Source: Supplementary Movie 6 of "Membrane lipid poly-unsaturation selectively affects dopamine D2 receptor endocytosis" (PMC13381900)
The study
The authors enrich cell membranes with polyunsaturated fatty acids and test how this affects agonist-driven endocytosis of the dopamine D2 receptor, other receptors and transferrin.

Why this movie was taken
It shows the pulsed-pH (ppH) assay on a comparison receptor, the β2 adrenergic receptor (β2AR). Live HEK-293 cells express SEP-β2AR, GRK2 and β-arrestin2-mCherry, filmed by TIRF microscopy (plasma membrane and about 100 nm near it) at 37 °C. Fatty-acid treatment of this cell is not stated. Panels: left, SEP-β2AR at pH 7.4; middle, SEP-β2AR at pH 5.5; right, β-arrestin2-mCherry at pH 5.5. SEP fluoresces at pH 7.4 but not 5.5, so in the middle panel surface receptors are dark and only receptors shielded from the acid buffer can glow. Buffers alternate every 2 s, so one frame is probably 4 s. Methods: 120 s baseline, 600 s isoproterenol (ISO, 100 nM), 180 s washout; however, '+ ISO' is printed on both the first and last frames available, so the label may not mark timing. No clock; scale bar length not stated.

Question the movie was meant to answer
Do receptor and β-arrestin2 distributions, and signal at pH 5.5, change over the recording, and if so where and when?

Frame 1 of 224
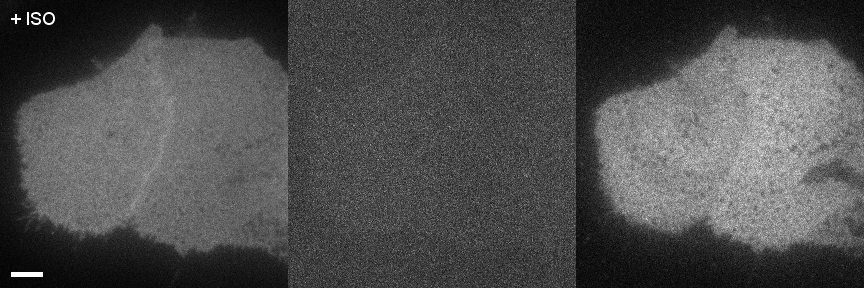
The β2 adrenergic receptor sits at rest in the plasma membrane here, with no sign yet of agonist-driven clustering or uptake. SEP-β2AR spreads almost evenly over the adherent membrane and into fine protrusions at the cell edge. A brighter curved seam divides the sheet, probably where two neighbouring cells abut or overlap and their membranes add up.

From other work, isoproterenol-bound β2AR activates Gs, GRK2 phosphorylates its tail, and β-arrestin2 moves from cytosol to receptor, linking it to clathrin and AP2. Coated pits gather the complex and dynamin cuts the vesicles free. The alternating buffers probe that last step: acid quenches SEP still open to the outside, so a receptor glowing at pH 5.5 must lie in a closed, not yet acidified compartment.

At pH 5.5 the cells are only just brighter than the bare glass, so surface receptor is well but not perfectly quenched. A single faint speck at the left cell's margin may be one resting endosome; otherwise no receptor-loaded vesicle stands out. β-arrestin2-mCherry is a diffuse haze without distinct puncta, as expected for a cytosolic pool; its dark patches are probably organelles or places where the cell lifts off the glass. Despite the printed "+ ISO", this pattern fits the pre-agonist baseline, though one frame cannot prove it.

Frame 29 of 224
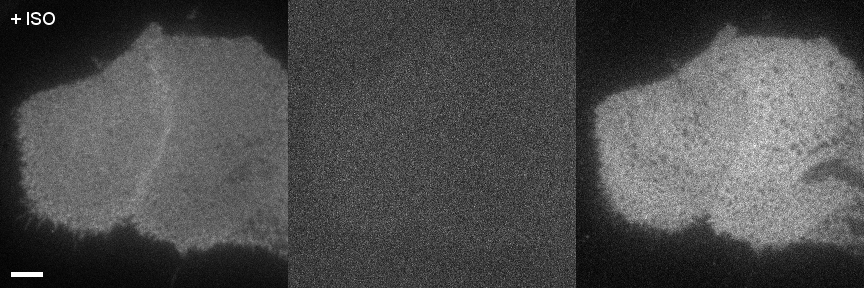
The receptor system stays at rest over these 28 frames, about 110 s if each frame is 4 s. SEP-β2AR remains spread through the adherent membrane without lasting clusters, and β-arrestin2-mCherry stays a diffuse cytosolic haze with no puncta. At pH 5.5 clear specks are very rare, about one in every ten frames, and only one, in the right-hand cell at frames 15–17, lasts three frames. Repeated acid pulses therefore reveal no build-up of sealed, receptor-loaded vesicles. That steadiness matters as a control: alternating the buffers does not by itself drive visible arrestin recruitment or receptor uptake. It also strengthens the baseline reading, since in other work β2AR recruits arrestin within tens of seconds of agonist.

The cells themselves are alive and moving slightly. The junction-like seam flexes a little, and some dim patches in the right-hand cell, near its lower margin, partly fill in for the receptor. The cytosolic arrestin in the same patches hardly changes, so this is probably a small local movement of membrane toward the glass, not recruitment of either protein.

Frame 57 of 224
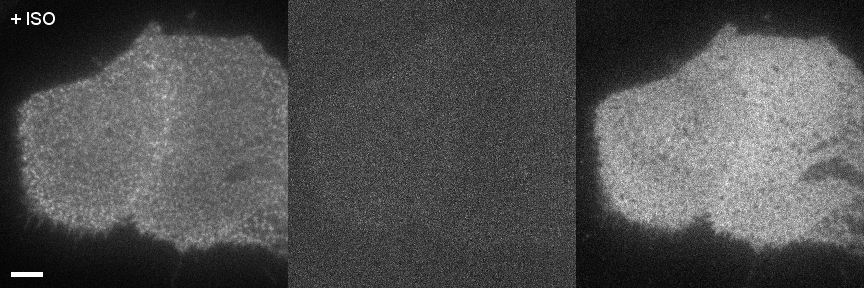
The β2 receptors have switched from resting to agonist-driven behaviour: SEP-β2AR gathers into many small clusters. The membrane is still nearly even at frame 34, grainy at the cell margins and seam by about 38, clearly punctate there by 43, and spotted across both cells by 57. At 4 s per frame this begins about 150 s in. A one-frame rise of the acid signal across both cells at frame 31 probably marks the solution switch at the planned 120 s, so clustering follows isoproterenol by about half a minute. The left cell's interior lags its margin by roughly 30 s, perhaps because pits are more active or drug access easier at the edge.

The clusters glow at pH 7.4 but almost none do at pH 5.5, so most of this receptor is still open to the outside, probably in clathrin-coated pits. A few faint acid-resistant specks around frames 47–55 exceed the baseline rate; one lasts five frames, so the first scissions may be starting.

β-arrestin2 joins weakly and without distinct puncta. Its signal near the membrane rises by about 10%, and it becomes enriched under the new receptor clusters as they grow. Receptor signal also rises about 7%, so cells settling closer to the glass may add to the overall gain, but not readily to the matching local enrichment.

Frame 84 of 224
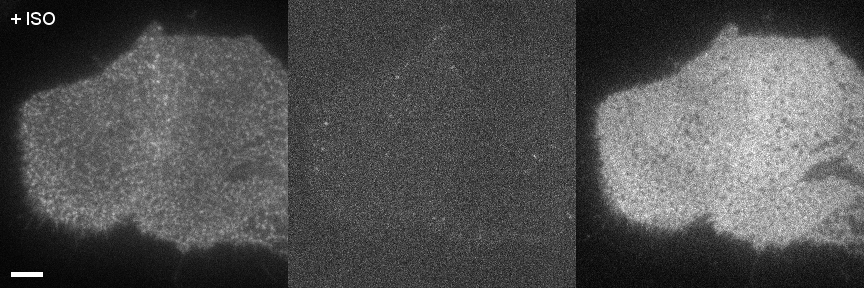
The cells have now probably moved from gathering β2 receptors to cutting some of them off into sealed vesicles. At pH 5.5, three or four receptor specks per frame clear the noise from about frame 61, and six to nine by 84, mostly near the left cell's margin and upper edge, with a few in the right-hand cell. Steady production thus starts about 1.5 min after clustering began, at 4 s per frame. Leaky quenching would light up the densest clusters in general, yet nearly all stay dark in acid, so scission fits better.

Most specks fade within a few frames, as expected if vesicles soon acidify or leave the TIRF zone. One near the notch between the cells stays in place through frames 64–83, about 80 s, so it is more likely a lingering vesicle or endosome than fresh scission.

Receptor clusters also become more distinct farther into the left cell, so the response is no longer mainly at the edge. β-arrestin2 still looks diffuse, but it remains about 11% brighter at receptor clusters than just beside them, against 6–7% at receptor-rich spots before agonist. Recruitment is therefore sustained, only too weak to make distinct puncta against the bright cytosolic pool.

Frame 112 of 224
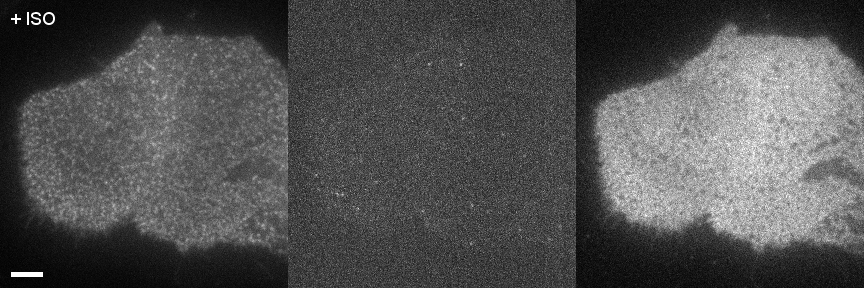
The β2 receptors appear to have settled into steady, continuing uptake, with clusters persisting in both cells while most individual acid-resistant vesicles come and go. About 5 min after clustering began, at 4 s per frame, SEP-β2AR puncta still fill the membrane, including the left cell's interior. The surface receptor signal has begun to fall, by about 10% from its level around frames 61–70, faster than the slight drift before agonist, while arrestin does not fall. Focus loss is therefore unlikely; receptor removal probably contributes, with some bleaching. The seam also stands out slightly less.

At pH 5.5, specks reach their most sustained high at frames 88–95, about ten per frame, become sparse around 98–103, and are numerous again at 112, where they lie along the left cell's lower margin and also well inside the cell sheet. Most last only a few frames and they do not build up, so vesicles probably lose their signal about as fast as new ones form. One in the left cell's lower part persists from frame 102 and may be an endosome near the membrane.

β-arrestin2 still shows no distinct puncta, but its weak enrichment at receptor clusters holds steady, so clustering continues with only a modest arrestin build-up at the membrane.

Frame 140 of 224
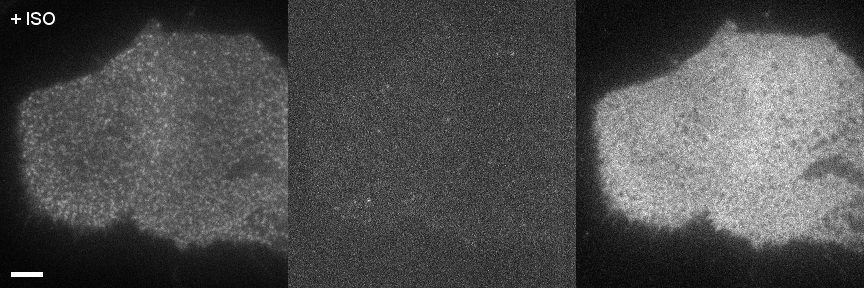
The β2 receptors remain in the steady uptake phase, with no new stage over these 28 frames (about 110 s at 4 s per frame). Nearly 7 min after clustering began, SEP-β2AR puncta still cover both cells, so pits are probably still gathering receptor. The surface pool keeps shrinking slowly, now about 15% below its level at frames 61–70, but is far from exhausted. It may be large compared with the uptake, or recycling may partly refill it: in other work on HEK293 cells most internalized β2AR returns rapidly to the membrane once agonist is blocked (PMC2569931). Bleaching must account for some of the loss.

Acid-resistant specks remain few and intermittent. They drop to one or two at frames 119–120, reach nine at 128 and 131, and number about seven at 140. Such swings fit small numbers of short-lived vesicles rather than a change in rate. The left cell's lower part holds about twice its share of specks for its area, which suggests frequent scission there, but not all of them are new: one speck keeps the same place from frame 102 to about 127, some 100 s, as a lingering vesicle or endosome would.

β-arrestin2 still shows no distinct puncta and stays weakly enriched at receptor clusters.

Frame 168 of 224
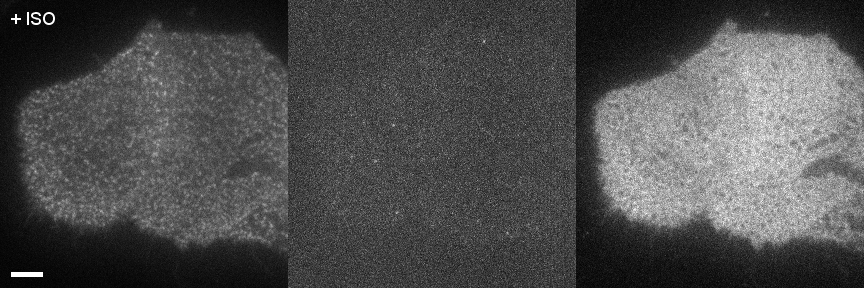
The β2 receptors are still in steady uptake, now nearly 9 min after clustering began (at 4 s per frame) and shortly before the planned washout. SEP-β2AR puncta persist across both cells, and their contrast against the surrounding membrane is as high as ever, so the clustering machinery shows no sign of shutting down while agonist is presumably present. The total surface signal continues its slow decline.

Sealed, receptor-loaded vesicles remain few. Acid-resistant specks are more numerous around frames 148–150, about ten per frame, and only a handful stand out at 168, scattered through both cells, with no lasting accumulation. One bright speck at the left cell's upper edge appears at frame 150, stays in the same place through 165, then is gone. Its near-continuous presence for about 60 s fits a single vesicle or endosome held near the membrane better than repeated release. The left cell's lower part now holds little more than its share of specks for its area, so any favoured scission region there is not fixed.

β-arrestin2 remains without distinct puncta, yet still about 11% brighter at receptor clusters than beside them, so arrestin is engaged for as long as clustering lasts. The small dark spots in the right-hand cell are probably organelles that exclude the cytosolic protein.

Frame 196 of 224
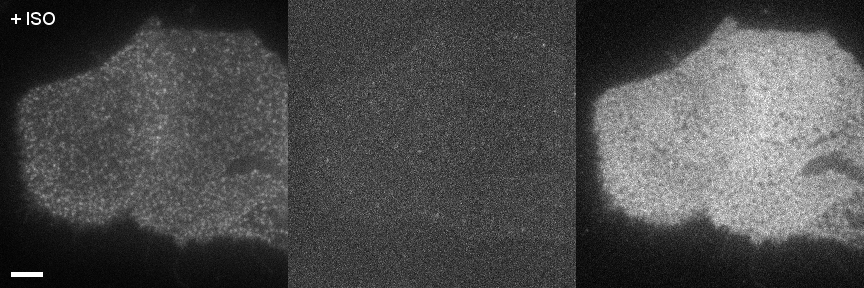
The β2 receptors keep clustering and producing a few sealed vesicles, although the planned washout should fall near frame 180 (at 4 s per frame). SEP-β2AR puncta still cover both cells at frame 196, about a minute past that point, with their contrast unchanged and no return to the even resting membrane. In the study's comparable D2 receptor movie, clusters weaken visibly within a minute of the agonist label going off. Here either isoproterenol is still present, as the unchanging "+ ISO" label would have it, or receptors already phosphorylated and held in pits take longer to disperse.

Acid-resistant specks continue at frames 187–191, several in the left cell's lower part, and only a few stand out at 196. Similar lulls occurred earlier, so this is not yet evidence that scission is slowing. A speck near the right-hand cell's upper edge stays visible from frame 167 to 174, about 30 s, and flashes again at 177. This fits a vesicle moving in and out of the TIRF zone, though a second release at the same site would look similar.

β-arrestin2 also keeps its weak enrichment at receptor clusters and its overall level near the membrane, so there is no sign of it leaving after the planned washout.

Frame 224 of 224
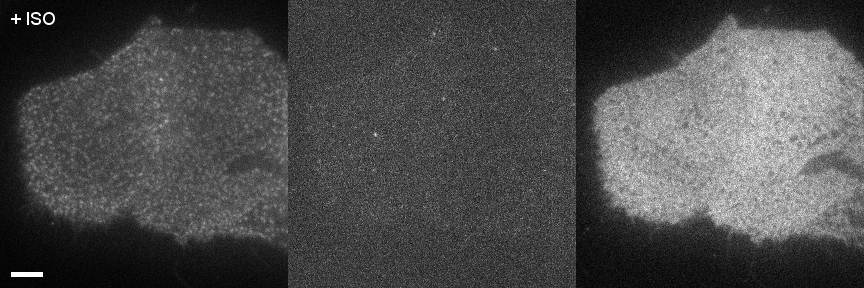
The β2 receptors end the movie still clustered, with no clear return to the resting membrane. The roughly 900 s total (at 4 s per frame) matches the full planned protocol, so washout may have begun nearly 3 min ago. Yet SEP-β2AR puncta remain across both cells at frame 224, dimmer only in step with the surface signal, which is now about 27% below its level at frames 61–70. Either isoproterenol lingers, or receptors already held in pits disperse slowly. If recycling is refilling the surface, it does not yet outpace removal and bleaching.

A few sealed vesicles still hold receptor, and some stay put. A speck inside the left cell keeps its place from frame 204 to the end, about 80 s, dimming around 210 and then brightening. Such a spot is more likely a vesicle or endosome held near the membrane than new scission, so pH 5.5 signal this late is not all fresh uptake.

β-arrestin2 has slipped by only about 3% since the planned washout and still follows the receptor clusters faintly. Over the whole movie, receptor clustered, arrestin joined it weakly without forming distinct puncta, and some receptor reached acid-protected compartments.

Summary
Isoproterenol-bound β2AR is known from other work to gather in clathrin-coated pits, often with β-arrestin, and to enter cells when dynamin cuts vesicles free. Times here assume 4 s per frame. For about 130 s (frames 1–34) SEP-β2AR lay almost evenly in the membrane and acid-resistant specks were rare. From about 150 s (frame 38) receptors clustered, first at the cell margins and the seam, and by about 225 s (frame 57) clusters covered both cells. β-arrestin2 joined weakly at the same time: its signal near the membrane rose about 16% by frames 121–140, and it became enriched at receptor clusters, though without distinct puncta. Acid-resistant specks rose clearly from about 240 s (frame 61), peaked at about ten per frame at 88–95, then averaged about six, so the cells had probably begun sealing receptor into vesicles. Most faded within a few frames; a few stayed in place for 60–100 s. Surface receptor signal fell about 27% from frames 61–70 to the end, through uptake, bleaching or both. Clusters persisted to about 900 s, through the planned washout. The cells kept their overall shape.

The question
The movie answers most of it. Receptor distribution changes from even (frames 1–34) to punctate at the edges and seam (38–43), then across both cells (57–224). Signal at pH 5.5 changes too: about one speck per ten frames at first, hints at 47–55, and a sustained population from 61, scattered through both cells. Specks tend to appear where receptor and arrestin were already locally enriched, which is the signature used to call scission in earlier pulsed-pH work (PMC6773865); arrestin rises slightly further as a speck appears. β-arrestin2 does redistribute, but modestly: it is about 11% brighter at clusters than beside them, against 6–7% at receptor-rich spots before agonist. Agonist and washout times remain inferred, since the label never changes, although a one-frame acid-signal jump at frame 31 supports a switch near 120 s. One field of unstated treatment cannot show any fatty-acid effect, and lingering specks mean raw counts are not a scission rate.

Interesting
First, β2AR clusters abundantly with only faint arrestin enrichment. In the study's D2 receptor movie arrestin forms obvious puncta and its membrane signal roughly doubles. In other work, cells lacking both β-arrestins do not cluster β2AR until β-arrestin2 is restored, and β2AR binds it only transiently (PMC9681205), so brief contacts seen against a bright cytosolic pool, or untagged arrestin, could explain this. I am confident that recruitment is weak here, less of its cause. Lower β-arrestin2-mCherry expression in arrestin-knockout cells would test it.

Second, clusters appear at the margins before the interior, by roughly 30 s in the left cell and less in the right. Drug may reach the membrane under the cell late, or pits may be more active at edges. I am fairly sure of the order. Tracking a dye added with the agonist, plus labelled clathrin, would separate these.

Third, β2AR clusters outlast the planned washout, whereas D2 receptor clusters weaken within a minute of theirs. Isoproterenol may linger, or pits may hold phosphorylated β2AR longer. I am unsure, because washout is unmarked and each receptor is seen in one movie. Adding an antagonist at a marked time would test both ideas.

